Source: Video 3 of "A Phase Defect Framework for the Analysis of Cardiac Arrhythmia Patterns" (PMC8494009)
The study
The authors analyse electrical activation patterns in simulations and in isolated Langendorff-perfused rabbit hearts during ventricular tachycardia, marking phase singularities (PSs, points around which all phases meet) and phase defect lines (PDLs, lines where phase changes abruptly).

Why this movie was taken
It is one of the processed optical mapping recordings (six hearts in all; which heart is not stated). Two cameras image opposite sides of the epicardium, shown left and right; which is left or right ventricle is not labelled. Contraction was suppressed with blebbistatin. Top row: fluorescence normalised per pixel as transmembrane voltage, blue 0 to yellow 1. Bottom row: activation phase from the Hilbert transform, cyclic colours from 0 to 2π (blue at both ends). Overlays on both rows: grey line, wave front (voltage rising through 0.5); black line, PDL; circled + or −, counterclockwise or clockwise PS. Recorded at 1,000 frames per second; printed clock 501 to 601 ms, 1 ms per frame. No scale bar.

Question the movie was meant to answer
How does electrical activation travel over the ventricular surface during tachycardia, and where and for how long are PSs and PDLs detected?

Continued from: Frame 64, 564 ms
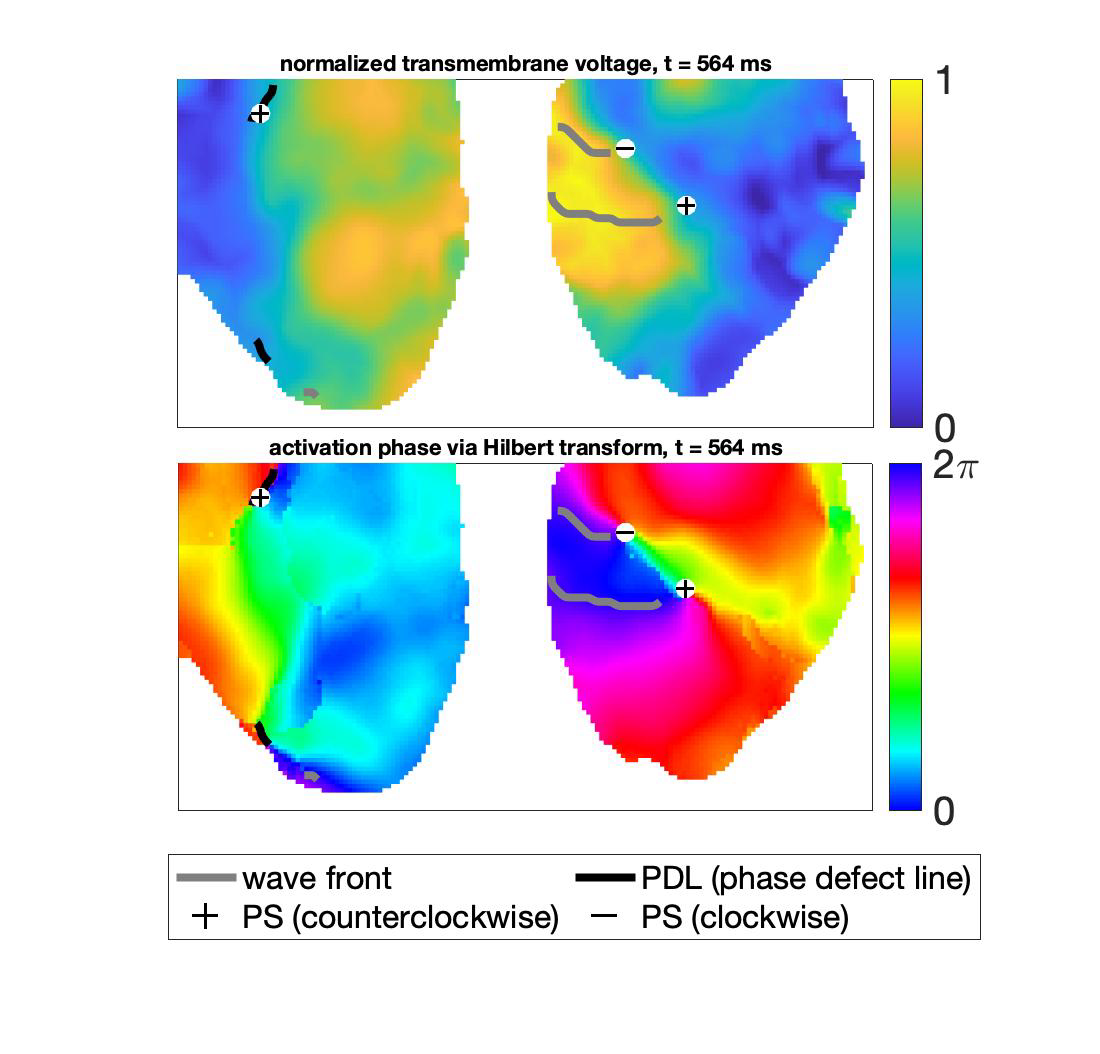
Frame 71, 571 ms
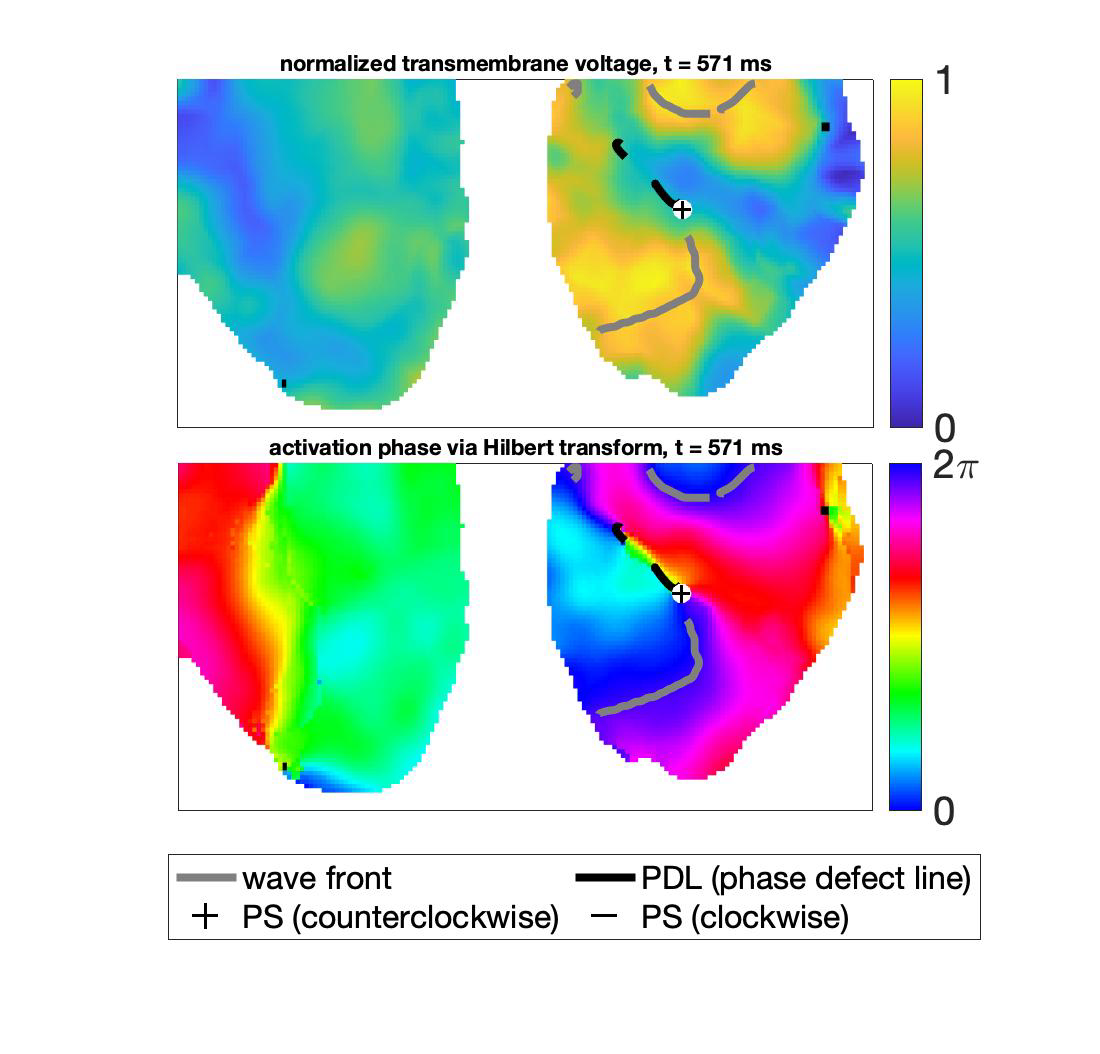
In the right view, the two arms of the re-entrant wave diverge. The apical arm keeps turning counterclockwise around the nearly stationary + PS, sweeping toward the apex and outer flank, while the near flank behind it starts to repolarise. The basal arm shrinks to a remnant at the basal corner and detaches from the central − PS, which gives way to PDLs along the gap by 569 ms. The near flank does not visibly re-excite the less excited centre across that line, probably because of refractoriness or poor coupling.

The central basal patch meanwhile becomes a strong, separate wave with an expanding, curved front from 569 ms. This repeats the 529 ms arrival and weakens my surface-only clockwise circuit: a deeper or unseen link probably re-excites the base.

In the left view, repolarisation continues, the + PS disappears and the border PDLs fade to a speck. The outer edge of the early flank begins depolarising, so its next activation looks imminent, though no front is drawn.

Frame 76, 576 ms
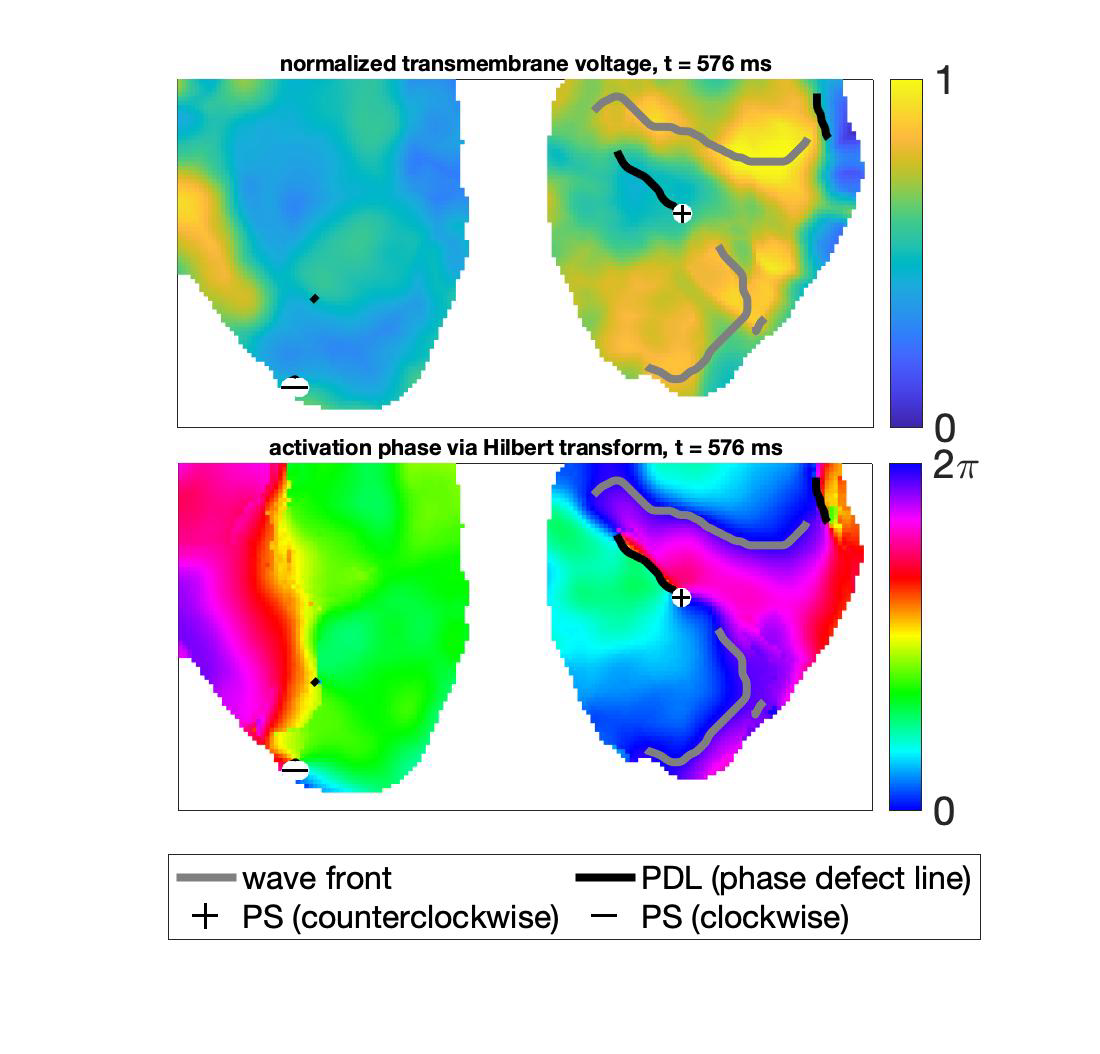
In the right view, a line of block between the recovering near flank and the unexcited centre now separates the two re-entrant arms. A PDL intermittently spans the gap and is continuous from 574 ms, ending at the nearly fixed + PS and, when detected, the − PS. This supports those PSs as ends of one block line rather than independent point pivots. The basal-corner remnant rejoins the expanding central basal wave by 576 ms, much as the basal fronts merged near 533 ms, so the mixed re-entrant and basal pattern is recurring.

The apical arm sweeps to the apex and toward the outer flank, where a patch ahead of its front depolarises. Unlike last cycle, no PDL bars its way there. Its upstroke and that of the basal wave already meet in outer and central muscle at about 573–575 ms, although the drawn fronts, near the voltage peak, are still apart. A PDL lengthens instead at the basal outer edge, beside still unexcited muscle.

In the left view, the early flank depolarises strongly as predicted, about 42 ms after its previous activation, while the rest approaches recovery. The apical − PS reappears only at 576 ms, so rotation remains unsupported.

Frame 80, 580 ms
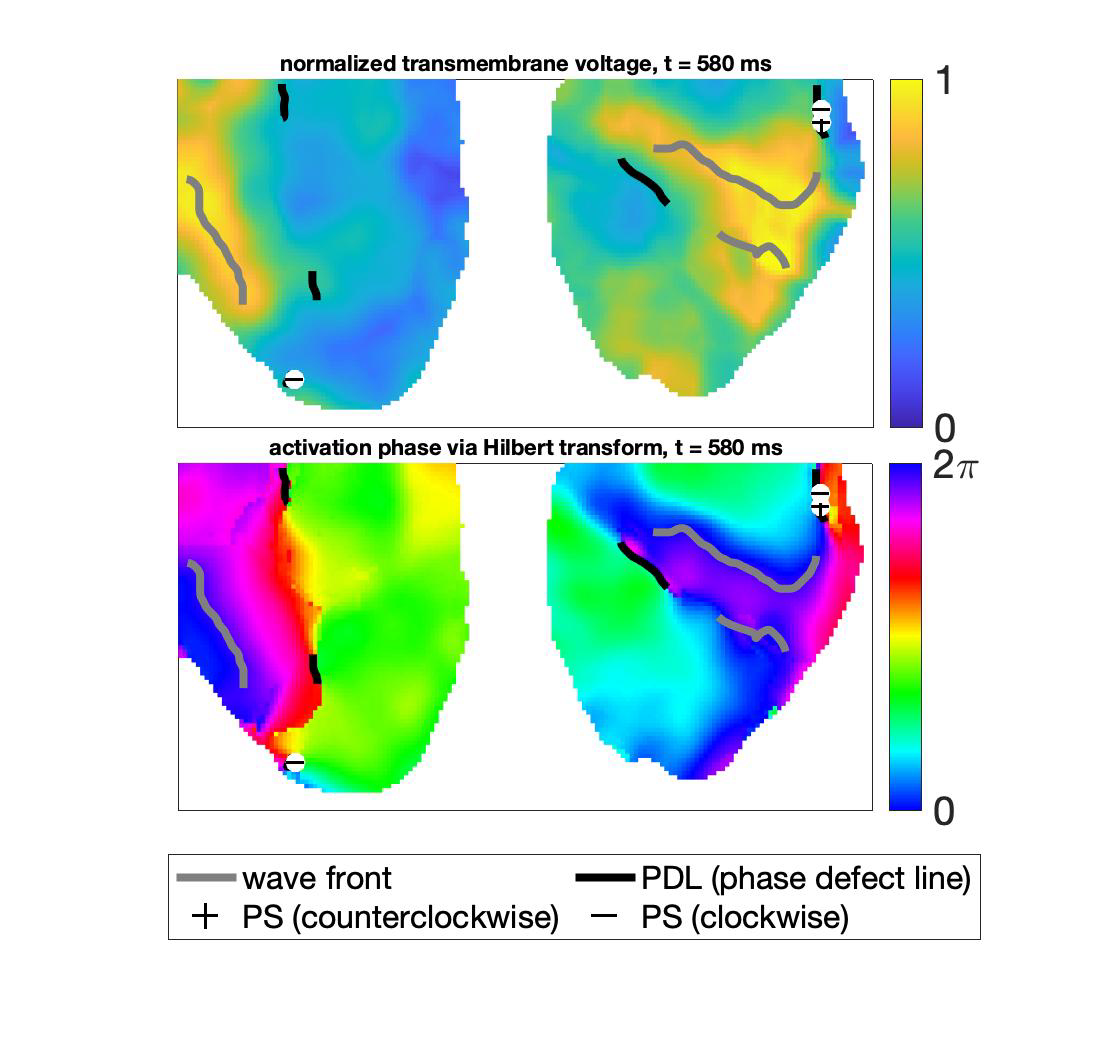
In the right view, the drawn crests of the basal wave and the re-entrant apical arm converge on the outer flank, so this cycle departs from the last, when the apical arm stalled. The arm's front divides at 577 ms: its apical part runs out at the edge by 580 ms, while the remainder faces the descending basal front. Muscle between them is already strongly depolarised, because the upstrokes met there a few milliseconds ago, so little is left to excite except small areas at the outer edge.

The central + PS, nearly fixed for most of the recording, jumps along the gap's PDL to beside the − PS at 578 ms and is then lost. The − PS is gone by 580 ms. Phase no longer winds around either site, so the paired rotation has ended; a shorter PDL nevertheless remains, favouring a block line over point pivots. Overlapping PSs on the basal outer PDL are not credible rotors.

In the left view, the early flank's front appears at 577 ms, lengthens and moves inward. PDLs appear ahead of it in two places along its inner border, one basal and one nearer the apex. They lie across the wave's path, unlike the straight line beside the flank at 533 ms, and could mark block or a phase-processing error.

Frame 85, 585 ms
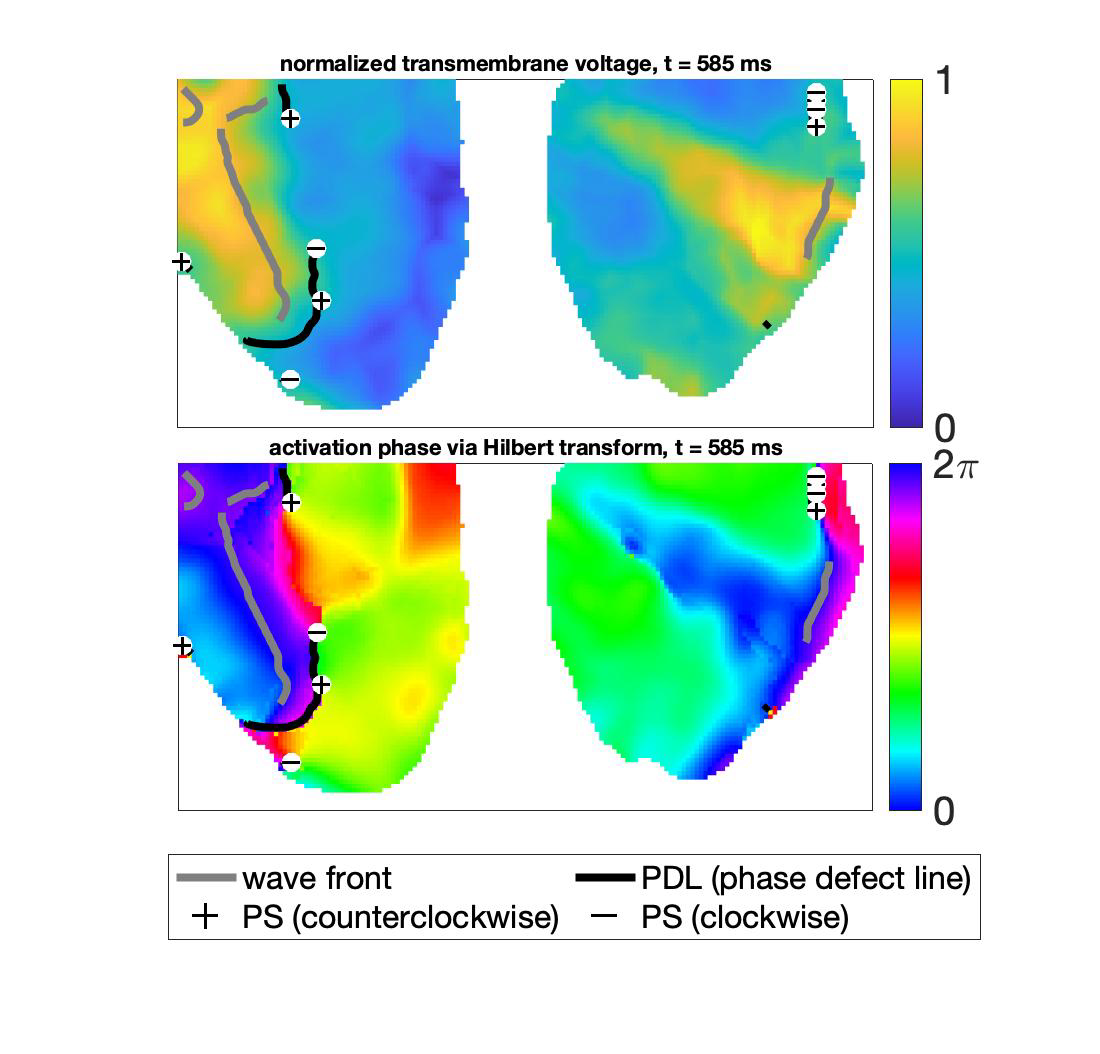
In the right view, the aftermath of the collision is complete, and the re-entrant pattern loses its visible head. The drawn basal and apical fronts join on the outer flank by 582 ms, shrink to a speck by 584 ms and vanish, as expected when each meets muscle the other has made refractory; the upstrokes themselves met at about 573–575 ms. A remaining front creeps toward the outer edge, which depolarised only weakly last cycle. The gap's PDL fades by 585 ms and the central PSs do not return, whereas last cycle a front still crept through here. The circuit has probably been interrupted, although slow crossing without a drawn front remains possible.

In the left view, the early-flank wave spreads inward and involves its base, where fronts appear from 583 ms. That base had only declined through the previous wave, so it skipped a cycle (peaks near 509 and 585 ms), which supports real block at the 533 ms line. A PDL lengthens and curves around the wave's apical end by 584 ms, consistent with block against incompletely recovered muscle. Paired PSs appear partway along it, so they are weak evidence for rotors. The far-flank base advances in phase but remains at low voltage; it may activate next.

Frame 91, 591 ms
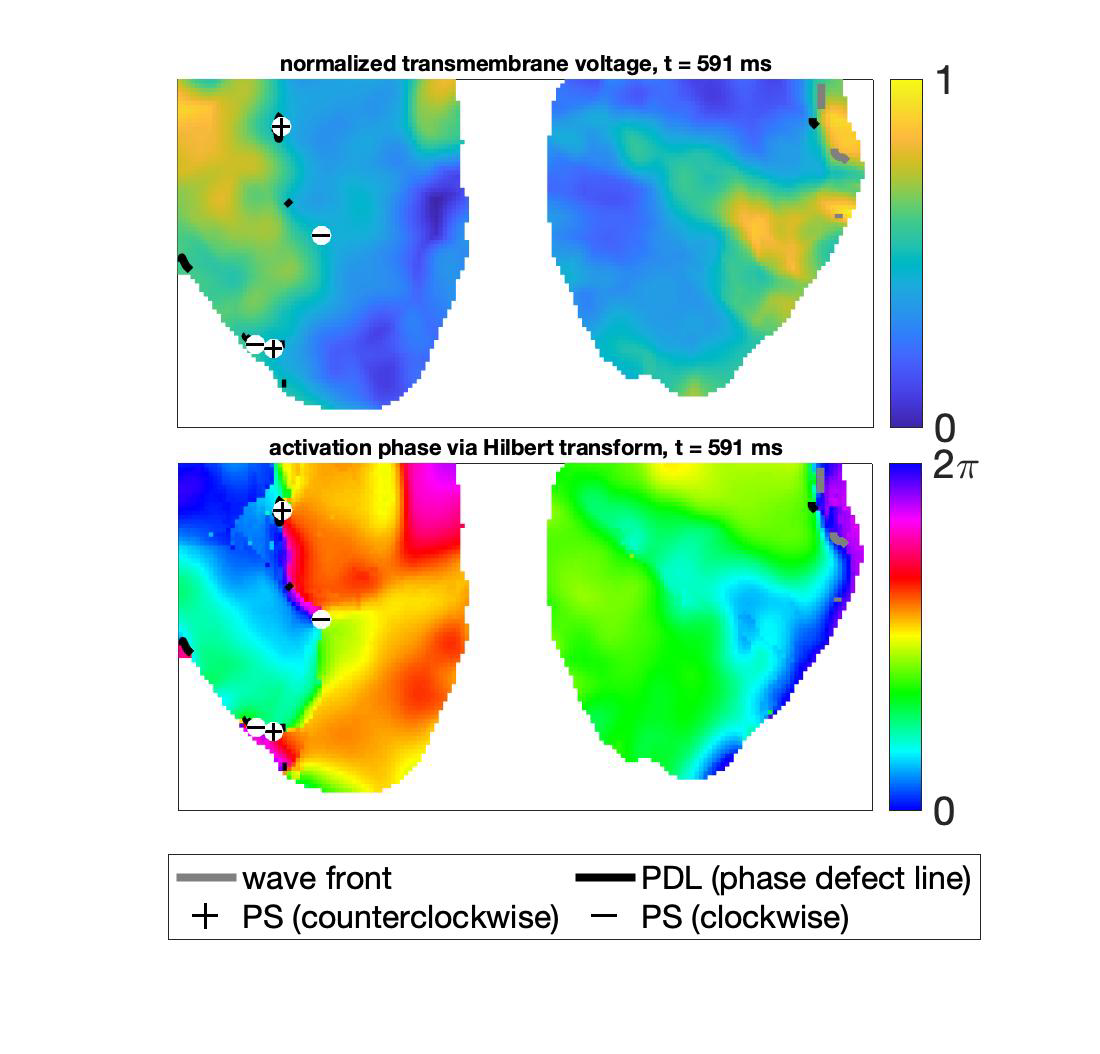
In the right view, late excitation reaches the last unexcited muscle while the re-entrant pattern stays without a head. The remaining front arrives at the outer edge, breaks up by 589 ms and is almost gone by 591 ms. The basal outer edge passes mid-upstroke at about 585 ms and is strongly depolarised by 589 ms. Its PSs vanish and its PDL shrinks to a speck, with a front drawn there at 591 ms. Its previous upstroke was near 506 ms, so it skipped a cycle, and after a slow initial rise it fires late in this one. Its PDL probably marked delay rather than permanent block, although a wave from the unseen side could have excited it. The gap shows no front, PS or PDL at the stage when a front crept through last cycle, which supports interruption.

In the left view, the early-flank wave stops at its inner border. Its front disappears by 590 ms, depolarisation behind it fades, and the curved PDL shortens as the phase step softens, without visible activation beyond. A nearly fixed − PS remains there, with no rotation shown. The far-flank base begins depolarising as predicted, roughly 45–50 ms after its previous activation.

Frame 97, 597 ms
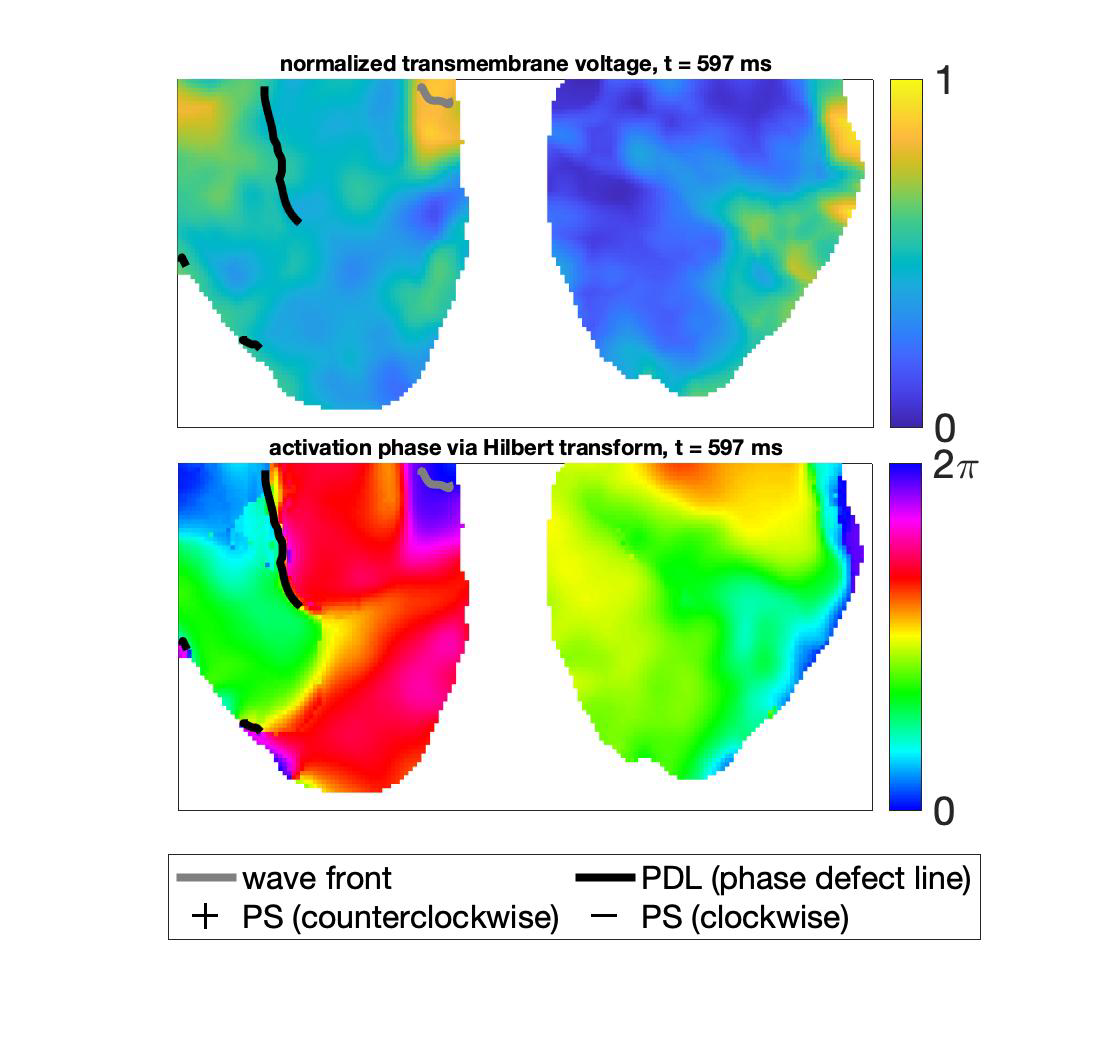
In the left view, the far flank's next activation is under way, while a line of abrupt phase difference separates it and the centre from the early flank. The far-flank base depolarises strongly, with a front from 594 ms, and a second patch nearer the apex starts rising by about 595 ms. This repeats the two-site pattern of 546–550 ms, favouring a recurrent deeper or unseen source.

The early flank repolarises while the centre nears activation, so the inner-border PDL regrows, joining by 593 ms and reaching the base by 597 ms; its earlier shortening was only temporary. PSs jump along it, change in number and vanish by 596 ms, so they look like detections on a line of block or delay rather than rotors.

In the right view, the late outer-edge front runs out by 595 ms and repolarisation prevails. The near flank falls further, whereas it showed weak depolarisation one cycle earlier, and the gap has no PS or PDL. This strengthens the interruption reading; the phase-advanced central base may activate next.

